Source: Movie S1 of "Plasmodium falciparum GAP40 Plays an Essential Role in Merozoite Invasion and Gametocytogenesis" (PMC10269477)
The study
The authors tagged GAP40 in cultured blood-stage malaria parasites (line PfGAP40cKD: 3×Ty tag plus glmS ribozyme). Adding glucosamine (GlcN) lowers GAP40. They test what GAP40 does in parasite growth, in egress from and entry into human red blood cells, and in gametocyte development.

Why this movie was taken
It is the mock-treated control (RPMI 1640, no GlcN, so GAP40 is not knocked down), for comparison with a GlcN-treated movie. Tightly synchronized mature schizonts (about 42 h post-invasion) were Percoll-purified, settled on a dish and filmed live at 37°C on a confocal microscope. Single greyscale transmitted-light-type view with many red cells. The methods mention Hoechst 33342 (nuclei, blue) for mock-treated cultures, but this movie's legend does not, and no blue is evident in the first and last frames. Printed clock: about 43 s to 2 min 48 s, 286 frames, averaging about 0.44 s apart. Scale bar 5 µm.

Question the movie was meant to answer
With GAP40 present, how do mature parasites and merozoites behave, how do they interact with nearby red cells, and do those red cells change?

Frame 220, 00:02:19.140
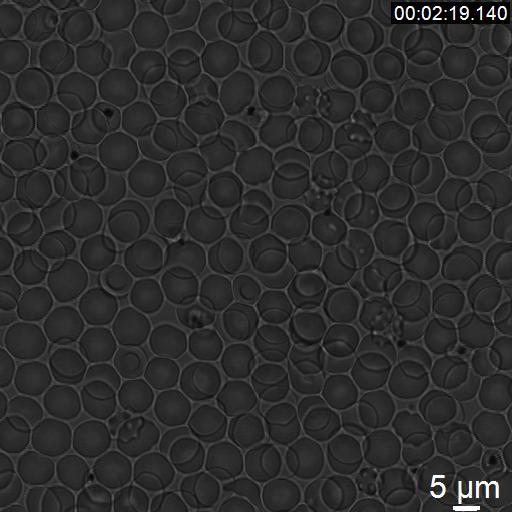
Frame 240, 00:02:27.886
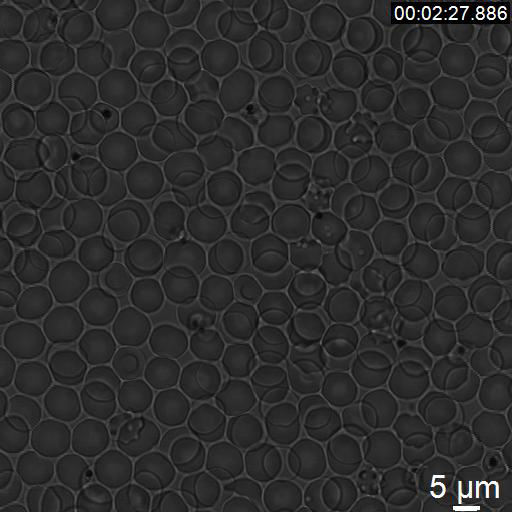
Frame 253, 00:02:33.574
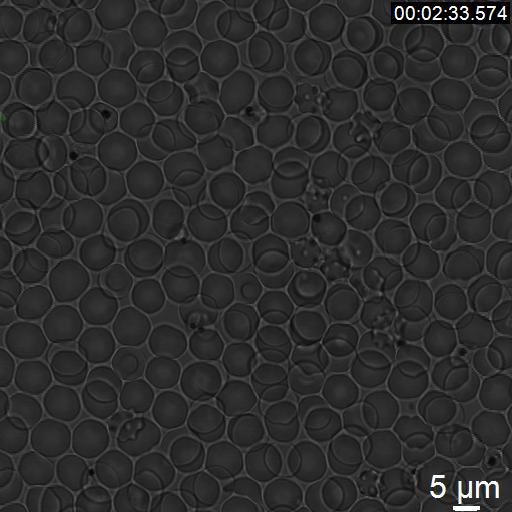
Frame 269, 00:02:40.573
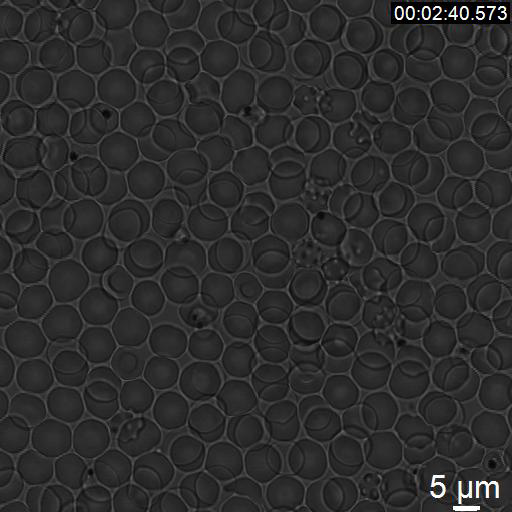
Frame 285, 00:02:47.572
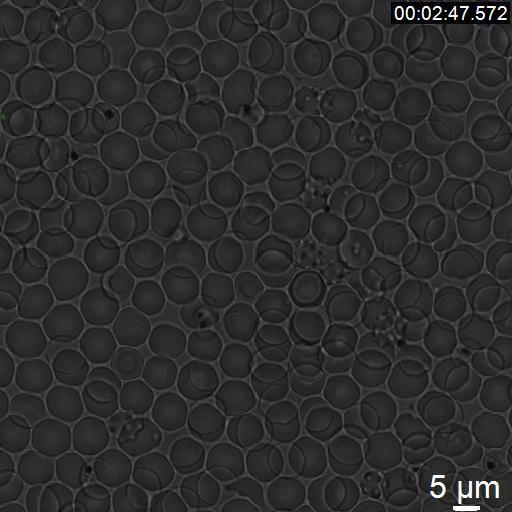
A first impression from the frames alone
Two neighbours crenate about 12 s apart while the cell with the longest granule exposure stays smooth. Seen: the lower-left cell begins to change at about 2:16 and the next cell below grows bumps at about 2:28.8; both are spiculate to the end. The central erythrocyte carries granules for most of the movie and keeps its size and smooth rim. The two responders were contacted or briefly bent at about 1:16-1:24. Inference: a discrete event such as rhoptry discharge or entry sets the response, rather than dwell time. Near-synchrony could come from merozoites of one burst attacking together, from one parasite touching both cells, or from a signal passing between touching cells.

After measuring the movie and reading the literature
Two neighbouring red cells turn spiky after attack
After one malaria parasite burst, two touching red cells with parasites on or beside them shrank and became spiky within about 13 seconds of each other, roughly a minute after contact, while other nearby cells stayed unspiked; this fits the known red-cell reaction to an invasion attempt, although entry itself was not seen.

What could not be tested comes first: this movie shows no entry, calcium signal or ring stage, and it offers one pair of responders from one burst. Cause and synchrony are therefore inference.

When a malaria merozoite invades, the red cell is bent, the parasite enters, and after a pause the host shrinks and grows spicules. The reader saw two neighbours do this about 12 s apart while a third stayed smooth, and proposed that a discrete event, not contact time, sets the response.

The shape changes are real in 2 of 2 named cells. A and B go from smooth to spiculate and stay so. In a cell-body disc their bump signal rises about five-fold, and outlined area falls by about 40%; the central cell changes little. Comparing first and last frames over the field, A and B are the only clear new crenated cells, with one unresolved neighbour at an older cluster.

The interval is softer than stated. A usually leads, by 1.3-11.8 s across 27 threshold settings, and by -0.9 to 12.7 s at half-rise. Two measures ran against the clean picture: the central cell crossed a lower threshold in one of nine settings, and one control spot doubled; that spot proved to be a smooth cell with another sliding over it.

The smooth 'central erythrocyte' is a poor exposure control. It lies where the schizont sat before opening at about 52 s, and is probably a separate red cell above or below. Merozoites appear over it only in projection. Cell D and the cell below A also did not spiculate, so 0 of 3 adjoining cells did so before the movie ended, with only about 20 s of follow-up.

The timing is ordinary. Merozoites lie on or beside A and B at roughly 73-88 s; crenation begins about 48-75 s later, against published means adding to 50-62 s. That study found no crenation after PfRh5 block despite vigorous deformation, and crenation when entry was blocked downstream, and hypothesised rhoptry release. A motor-mutant study agrees entry is not required. It also matters that 8-27% of invasions gave no echinocyte, so a smooth cell does not prove absence of attack.

Near-synchrony needs no special cause: one burst starts both clocks, and even uniform scatter gives a gap under 12 s about 27% of the time. A shared merozoite or cell-to-cell signal remains possible.

In the knockdown movie 0 of 2 traceable cells beside one burst crenated. The source legend reports echinocytosis and Fig 3G shows both spiky cells without timing analysis. Its 0-14.2 s labels appear to span about 100 s of clock time.

Verdict: a real, known response; two cells, one burst.

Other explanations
1. One merozoite affecting both cells (~6%). For: merozoites sit at the A/B border, frames 96-104. Against: several merozoites are present and each cell has other contacts. Not excluded.
2. Signal or mechanical coupling between touching cells (~5%). For: A and B abut; body spiculation nearly coincides; C and D change appearance as A and B shrink. Against: 0 of 3 other adjoining cells spiculate by frame 286, though follow-up is only ~20 s; chance alone covers the interval. The needed test (touching versus non-touching pairs) cannot be run on one pair.
3. Non-specific crenation from light, drying or glass (~2%). Against: both clear new onsets adjoin the one burst.
4. Dwell time sets the response (~1%). Against: cells under long granule cover stay smooth; but attachment is unproven, so this is not a clean refutation.
5. Focus or overlap artefact (~1%). Against: lasting spicules, ~40% area loss, smooth cells at the same focus.

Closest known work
Nearest: PMC4344246 (Weiss 2015, opened). Same P. falciparum live sequence; crenation 31-38 s after internalisation in 73-92% of invasions; absent after PfRh5-basigin block despite vigorous deformation; present with cytochalasin D or R1/RON2 peptide; rhoptry release hypothesised. This already answers the event-versus-contact question. Left as new: only the anecdote of two touching cells crenating close together (n = 1 pair), which that mechanism predicts.
PMC7644091 (opened): 692 scored events, same phases, similar timings; crenation without entry in motor mutants; no neighbour analysis in the passages read.
Seen in search only, not opened: PMC2816683, PMC10113305, PMC3515438, PMC11441699.

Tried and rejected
A whole-field blob-energy map ranked mostly overlap changes, a moving infected cell and old crenated clusters, so it was not used as a detector; replaced by a by-eye comparison of first and last frames. A single onset frame per cell was dropped because it moves with disc size and threshold. Outline tracing failed for D. The merozoite entry moment could not be located. Field controls were fixed points, not tracked cells. Fig 3G was matched to the movie by eye, not correlation. Statistical testing of synchrony was not attempted beyond an illustrative null, with one pair.

